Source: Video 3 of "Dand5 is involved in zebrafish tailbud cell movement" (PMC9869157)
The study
The authors use live imaging and fate mapping in zebrafish embryos to ask how tailbud cells near the left-right organizer (Kupffer's vesicle, KV, a transient fluid-filled structure) behave, and whether left-right signals influence them, comparing wild-type embryos with dand5 mutants.

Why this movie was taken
It looks at an earlier stage than the authors' first recordings. It shows a wild-type Tg(sox17:GFP) embryo from the 10-somite stage, without treatment. GFP, in grayscale, labels the KV, the larger dispersed endodermal cells (future gut), and other non-KV tailbud cells, which are the cells of interest. Single panel from two-photon z-stacks (2 µm steps, 28°C); dorsal view, anterior up, left on the left. Frames are 6 min apart; the printed clock runs 0 to 360 and carries a seconds-like mark, but the stated interval and 61 frames indicate minutes. No scale bar is visible.

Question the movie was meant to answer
Where are the non-KV GFP-positive cells at this earlier stage, and how do their positions change over time relative to the KV and to the left and right sides?

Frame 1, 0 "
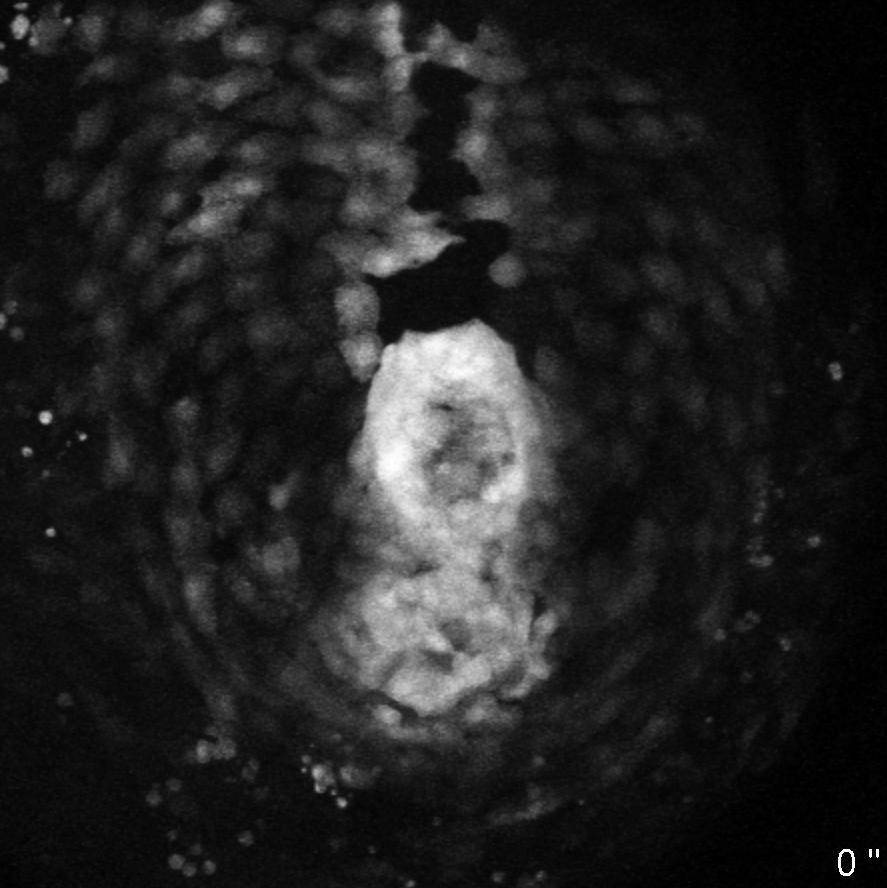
The zebrafish tailbud is a posterior growth zone whose progenitors extend the body, and Kupffer's vesicle sits within it as the transient left-right organizer. Other work shows that KV cells derive mostly from dorsal forerunner cells, which express sox17 and form a ciliated epithelium around a fluid-filled lumen. Their motile cilia drive a leftward flow that lowers dand5 on the left, relieving Nodal inhibition there. The sox17 reporter also marks endoderm, and GFP can persist after transcription stops, so brightness alone does not establish identity. This untreated wild-type embryo will show where the GFP-positive cells outside the KV start and whether they later favour one side.

At about 10 somites, the KV is already an organized epithelium: brightly labelled cells ring a dimmer centre, probably the lumen seen through its GFP-positive walls. Just posterior, and continuous with it in this view, a compact, irregular group of labelled cells lies close to the midline, with a few at its ragged edge. These are probably the non-KV cells of interest, perhaps sharing the forerunner lineage. Larger, dimmer endodermal cells lie dispersed anteriorly, flanking an unlabelled midline gap. They look brighter on the left, but slight tilt could cause that, and one frame cannot reveal directed movement.

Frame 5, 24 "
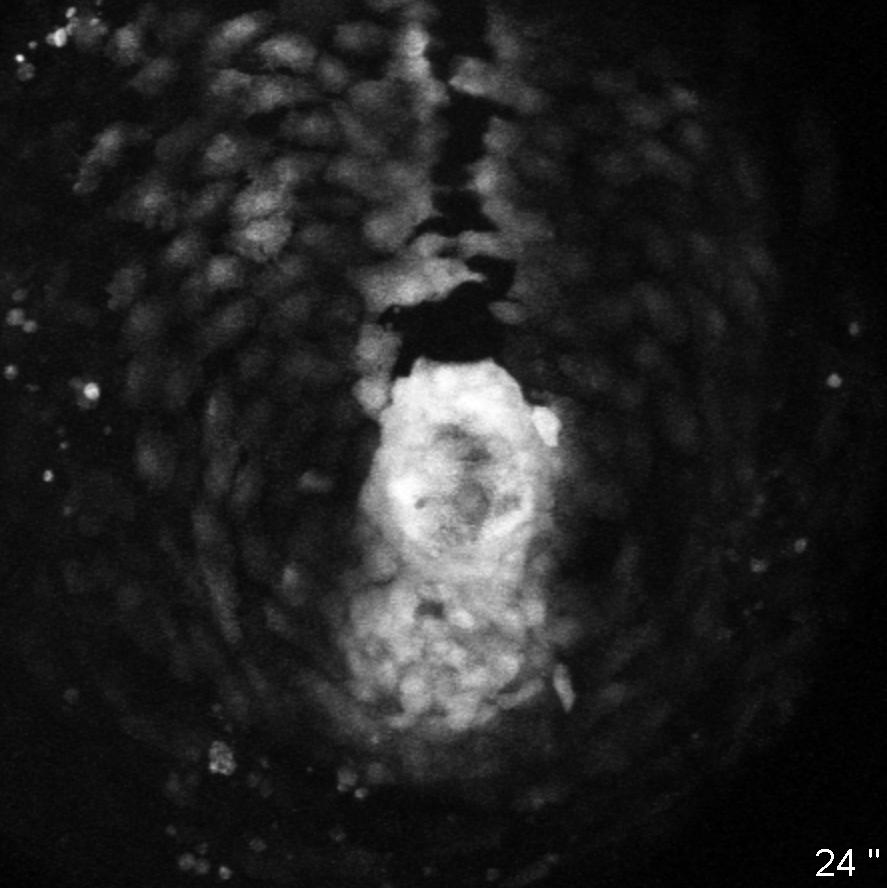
Over these 24 minutes the KV begins to close on the posterior cluster, while a few labelled cells rearrange at the margins. The KV and the endoderm just ahead of it shift posteriorly by similar amounts, but the cluster shifts only about a quarter as far, so the distance between KV and cluster shrinks by about a tenth. Drift of the whole specimen would move both equally; axis extension carrying the KV towards the cluster is more likely, although tail curvature could foreshorten the gap. The cluster stays attached near the midline, and its individual cells become easier to see. At its right edge one cell has elongated and now lies just outside the group, consistent with local loosening of adhesion.

A very bright cell bulges from the right anterior KV wall by the end. It could be leaving the epithelium or rounding up. Ahead of the KV, endodermal cells now bridge the midline gap at more points, and one on its left edge briefly becomes pointed, suggesting active protrusion. Two right-sided cells are too few to indicate a side bias.

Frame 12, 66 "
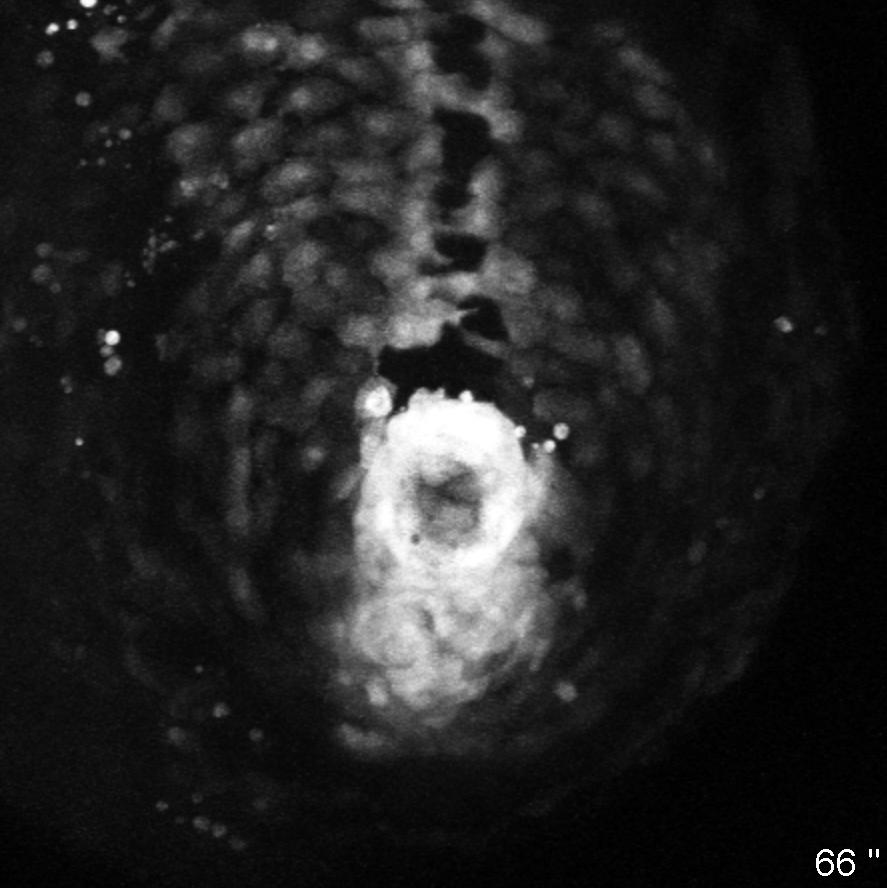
The KV keeps closing on the posterior cluster: by clock 66 more than a quarter of the starting distance between their centres has gone, because the KV advances with the endoderm ahead of it while the cluster hardly moves and its rear edge draws forward. The bright cell bulging from the right anterior KV wall neither migrated away intact nor simply rounded up: it broke into several small, bright, round bodies between clock 30 and 36, and these then scattered beside the KV. That speed and beaded form suggest apoptosis, although the reporter does not mark cell death and imaging stress could contribute. Similar beads appear along the anterior wall from about clock 54, and a left-flank cell becomes round and bright by clock 66, perhaps starting the same process.

The KV survives this local loss. It shortens along the body axis and becomes rounder, with a dimmer centre inside a more even ring, consistent with lumen pressure or wall remodelling, though a changed viewing angle could contribute.

The right-sided outlier changes from elongated to compact without travelling far, while a labelled cell group juts from the cluster's left posterior edge. There is still no convincing side bias.

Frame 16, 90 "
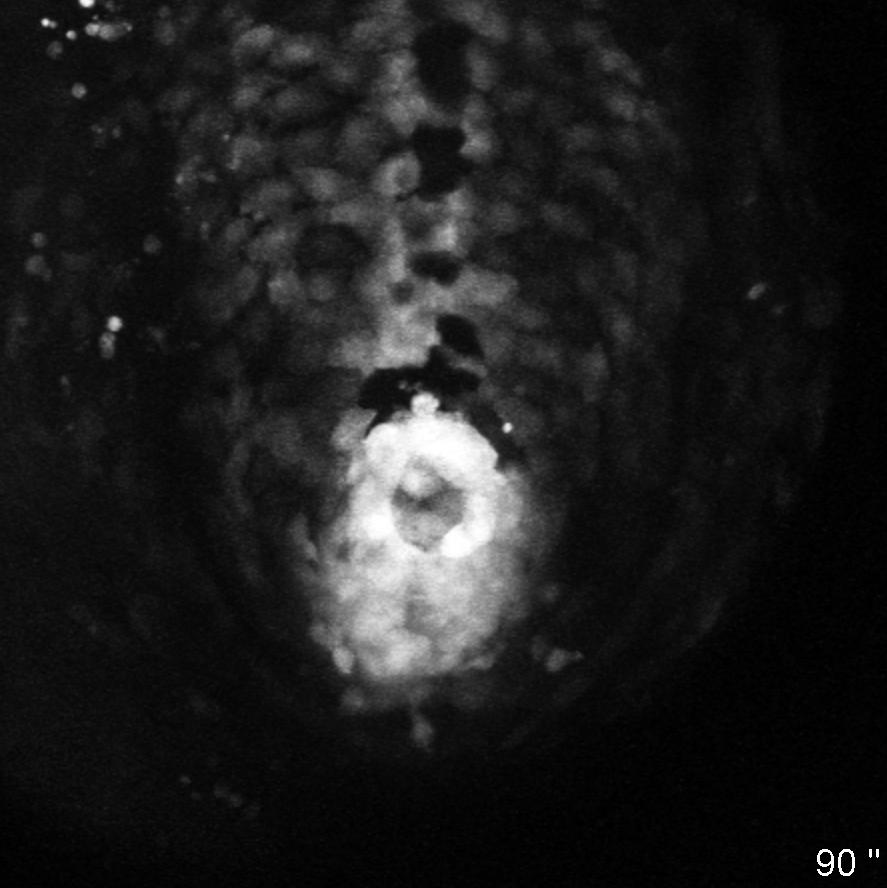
The KV is now pressing towards the posterior cluster: by clock 90 about 40% of the starting distance between their centres has gone, as the KV moves posteriorly and the shortening cluster moves slightly the other way. The KV is still an intact epithelium, but its cavity is changing. A distinct central space, probably the lumen, opens more clearly until about clock 78, then narrows by 90 as the ring contracts and its right posterior wall brightens into a thick spot. Cells may be bulging inward or fluid may be escaping, although a changed optical section could look similar.

Small bodies bud at the anterior wall, one now standing out from it, while the bright beads on the right dwindle to one, through clearance or loss from view. The left-flank cell dims after clock 72 without visibly fragmenting, so apoptosis there is not confirmed.

The non-KV cells remain a cohesive mass behind the KV and along its flanks. The right outlier becomes irregular and pointed, and a separate cell now extends behind the midline; both suggest active protrusion. Endodermal cells fill more of the midline gap ahead. Because midline and KV shift left together, this is probably specimen drift, not a side bias.

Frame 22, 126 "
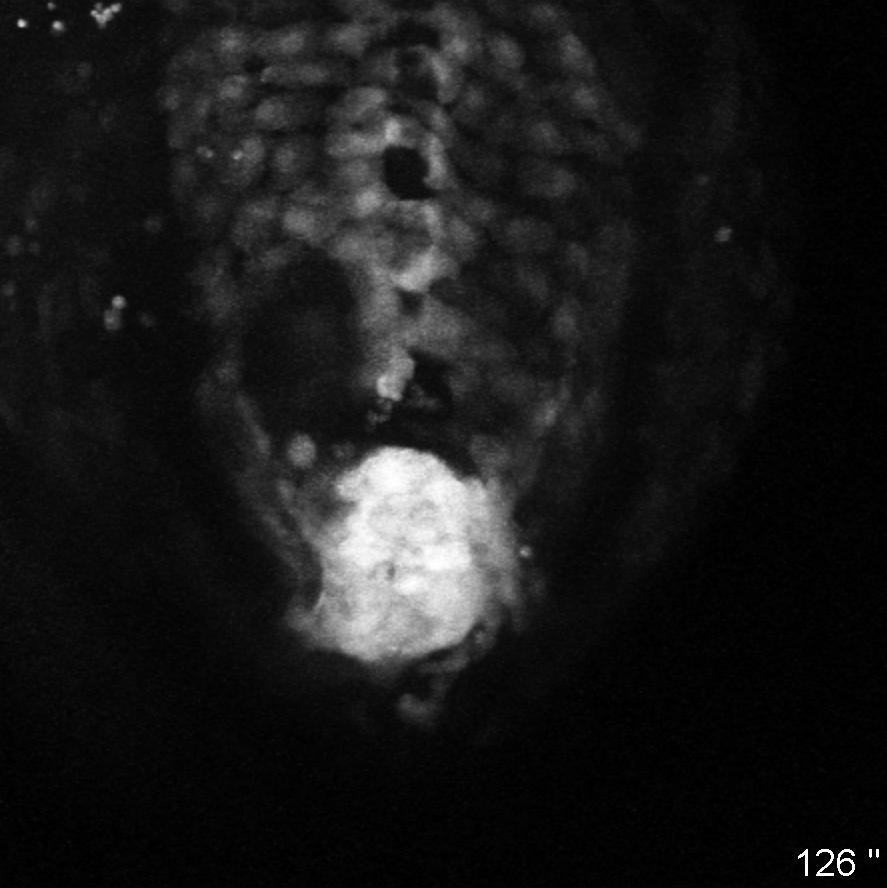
The KV has driven up against and into the front of the posterior cluster, and it appears to be losing its open lumen. About half the starting distance between their centres has gone by 126. The central space becomes smaller and fainter from about clock 108 and is barely distinguishable by 126, while labelled signal joins across it from the thickened posterior wall. Fluid loss with inward movement of wall cells could do this. Tailbud curvature may also foreshorten the KV and cluster and stack wall signal over the lumen, so collapse is not yet certain. Foreshortening alone is an unlikely cause of the approach, since the authors' three-dimensional reconstruction of a 10-somite embryo shows the KV closing on the cluster from the side as well.

The round body at the anterior wall detaches by about 102 and sheds a few small pieces, but its main part stays round and settles against the midline endoderm as the KV draws away. It could be an extruded cell, dying or not. On the left, an unlabelled area widens within the endoderm, probably as cells move apart or shift in depth.

The non-KV cells remain massed behind the KV, with a left posterior corner projecting and a sparse strand trailing from the right posterior edge towards the midline. Both sides have outliers, so there is no clear side bias.

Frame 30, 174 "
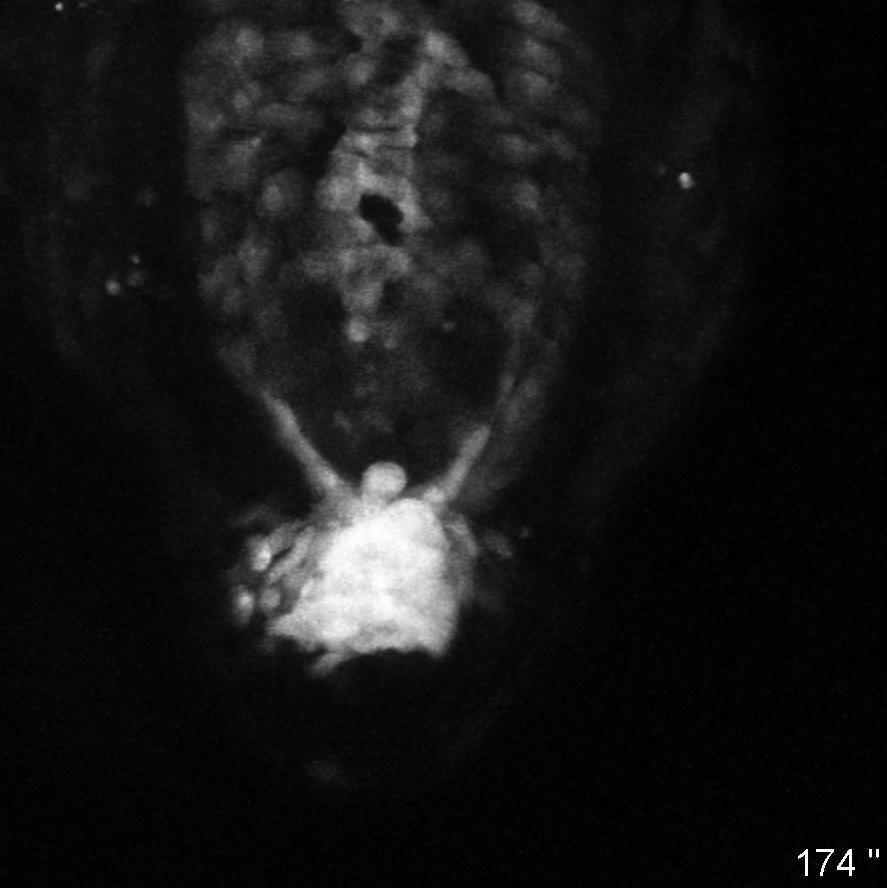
The KV has reached the cluster, and the labelled mass now separates into a compact core and a looser fringe. Small dark pockets, probably remnants of the lumen, show inside the core at about clock 144-156 but are gone by 174. This favours collapse, although foreshortening remains possible; in other wild-type embryos KV cells converge into the lumen at about the 14-somite stage and then disperse (PMC12211557), so some departing cells could be KV-derived.

From clock 144 the core's anterior corners join the endoderm on both flanks through two strands, which become straighter and brighter. They are probably elongated cells pulled taut as the tailbud extends, or an endodermal margin seen edge-on. A cell bulges from the anterior wall from about 150 and is large and round by 174, still attached and unfragmented.

A few cells with thin processes loosen on the right at about 132-144 but stay sparse. On the left a clump loosens from about 144, and by 162 elongated cells lie obliquely beside the core, which suggests weakened adhesion and active motility. Some left cells are round and bright by 174, perhaps dividing or dying. This is the first visible left excess. The axis just ahead of the core stays nearly straight, so in-plane tilt is unlikely to cause it, but right cells could lie deeper.

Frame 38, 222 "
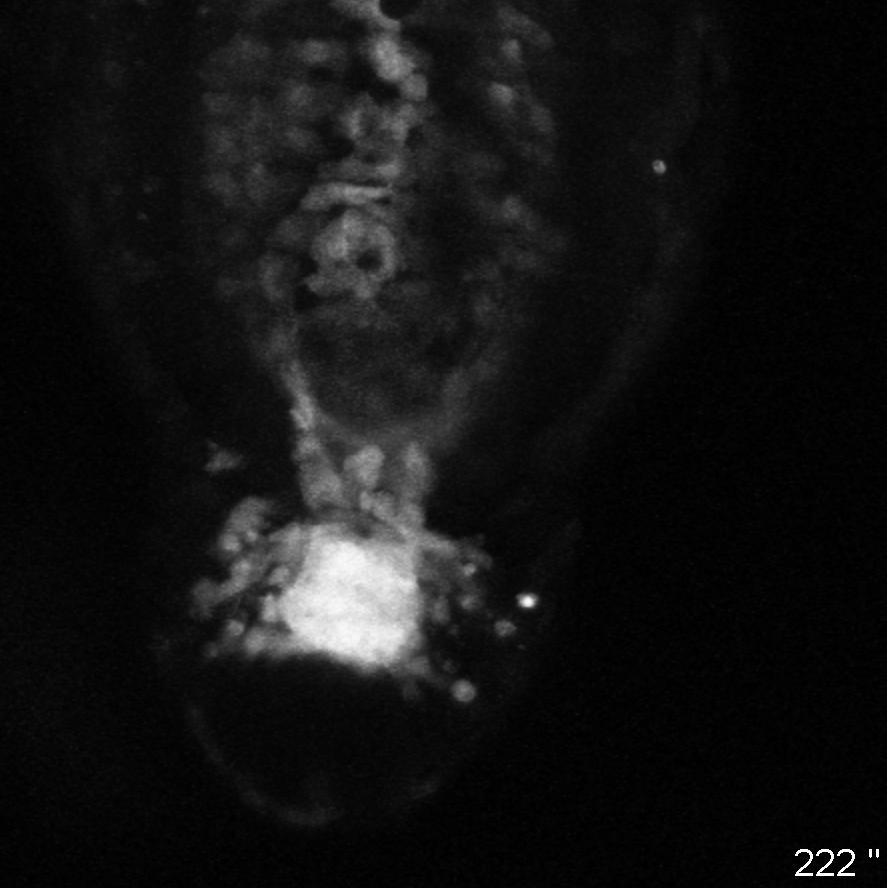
The non-KV cells are now dispersing on both sides, leaving a smaller, compact core with no visible lumen. On the left, elongated cells fan out and loosen into clumps, and a small irregular cell comes into view well anterior to the fringe from about clock 192-198; it is not seen travelling there. On the right, cells become separate from about 192, including a rounded cell off the posterior corner. This pattern fits adhesion loss and active motility, although tissue flow may carry cells too. The left fringe is denser, and its anterior cell lies about two cell lengths ahead of any separate cell on the right, so the two sides share dispersal but not anterior reach. A very bright, compact body on the far right at 222 could be dying or rounded for division.

The round anterior cell does not burst into bright beads: a second body appears behind it from about 192, and it becomes lobed by 216. Division or emergence of neighbours could explain this.

The two strands thicken and draw towards the midline, with a faint arc linking them, probably as posterior endoderm converges. Farther anteriorly, the midline endoderm's dark gap shrinks within a ring of cells.

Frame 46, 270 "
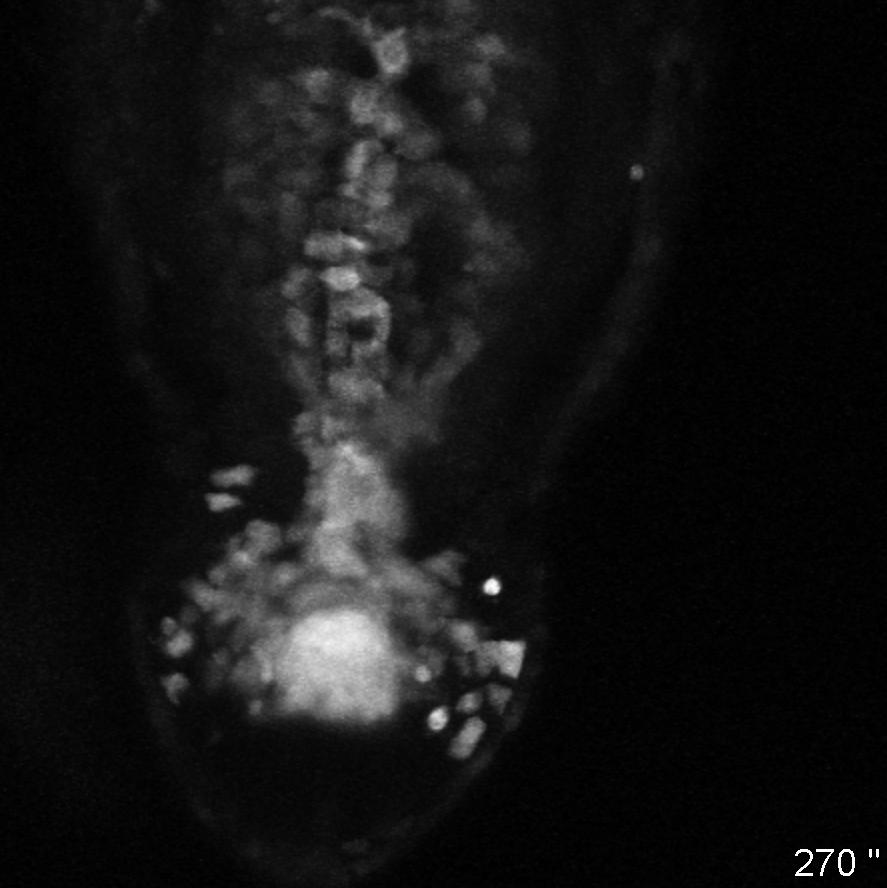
The non-KV cells are now spreading across the tailbud on both sides, but the left cells still reach farther anteriorly. On the left, the fringe loosens into separate cells near the lateral margin, and the isolated anterior cells stay about two cell lengths ahead of the right side's foremost cells. On the right, bright cells appear at the margin from about clock 240, mostly lateral and posterior to the core's front, including an angular one with a straight outer edge, perhaps pressed against the skin. The second left anterior cell emerges beside the first as a dim body at 228-234; the first never rounds up, so arrival from another depth fits better than division.

The KV-containing core shrinks and rounds up by 252, then dims. Cells leaving it fit this, though sinking deeper could also dim it. The very bright right body stays compact, with a small fragment beside it around 240-246, which favours death over division.

The two strands merge with the anterior cells between them into one midline column by about 252-264, and endodermal cells fill the space ahead. This fits convergence towards a gut rod. The midline gap nearly closes by 240 but a dark space is visible again from 252, so its earlier shrinkage was not lasting closure.

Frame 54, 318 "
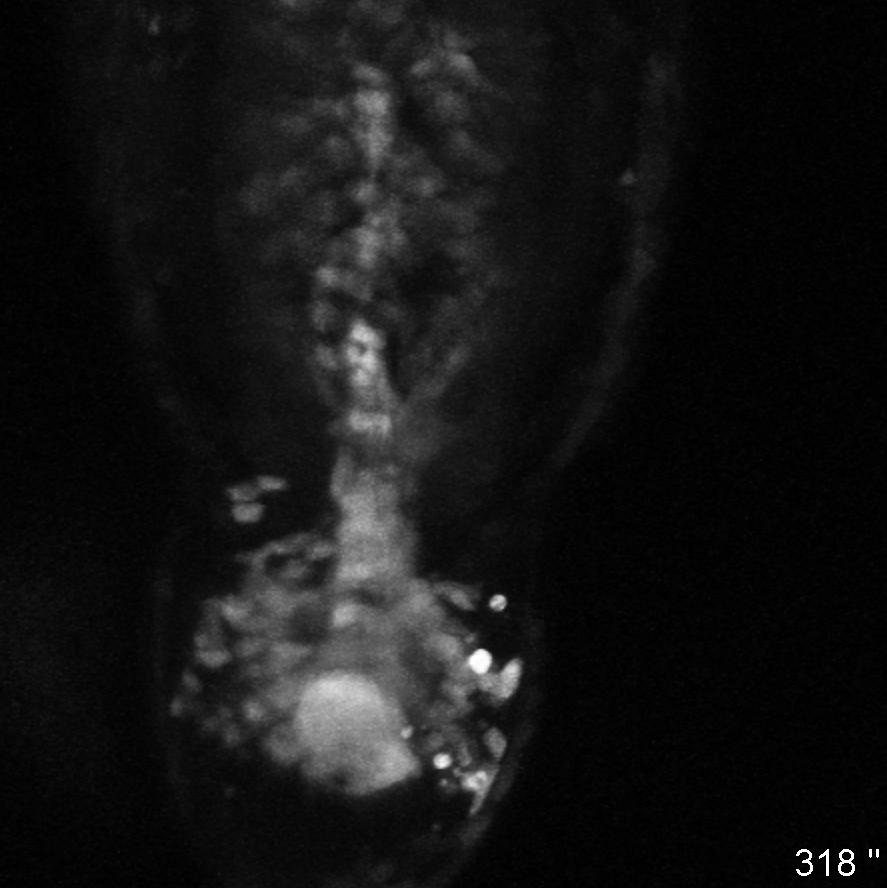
The tailbud continues to extend, and the non-KV cells divide, and some probably die, as they spread. In the left pair, the anterior cell rounds up at clock 276 and is two rounded cells by 288, which elongate again by 294. Rounding, splitting and re-spreading without debris strongly suggests mitosis, so this small group grows partly by division. It remains ahead of all separate right-sided cells.

On the right, a very bright body appears beside the angular marginal cell at 288, is paired with another at 294-300, and is a compact sphere by 318. Farther posteriorly, an elongated cell becomes irregular from 288 and lies among small bright pieces by 312. The small pieces fit apoptosis, perhaps with phototoxic stress, but the compact cell-sized bodies could equally be rounded living cells. Left-right differences in count may partly reflect local division and death.

The KV-containing core moves posteriorly about three times as far as the anterior endoderm, dims and narrows, leaving a looser mesh of cells anterolaterally. Cells can thus come to lie farther ahead of the core because it leaves them behind, without migrating forwards themselves. The midline endoderm becomes a slimmer, straighter column, consistent with continued convergence and extension.

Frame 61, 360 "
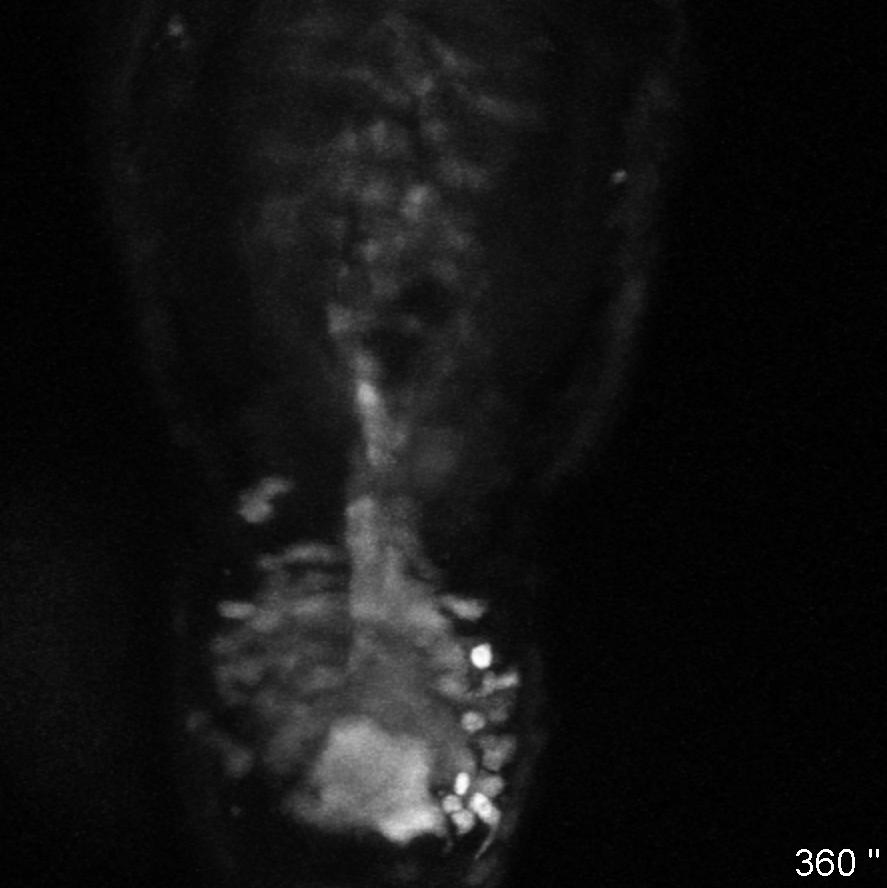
The non-KV cells end this recording spread along both flanks of the tailbud, with the left cells reaching farther anteriorly. Right-sided cells continue to separate into a row of compact, distinct cells along the margin, extending back beside the core. The left cells stay denser and dimmer, with several elongating across the body axis. By clock 360 the isolated left group lies about three cell lengths ahead of the foremost right cell, and the left transverse cells also begin farther anteriorly. Transverse cells on both sides are perhaps aligning with forming segments, though no segment marker shows this. Roll of the tail could make right cells sharper and left ones dimmer, but the tail is nearly upright in this view, so in-plane tilt is unlikely to produce the anterior lead.

The small anterior right body fades away, fitting clearance of a dying cell, but the very bright one near it persists. The posterior right bodies stay cell-sized and one trails a thin process, so these are more likely living cells than fragments.

The KV-containing core turns from rounded to angular around 336 while moving posteriorly, suggesting continued remodelling. The midline column narrows and extends towards it.

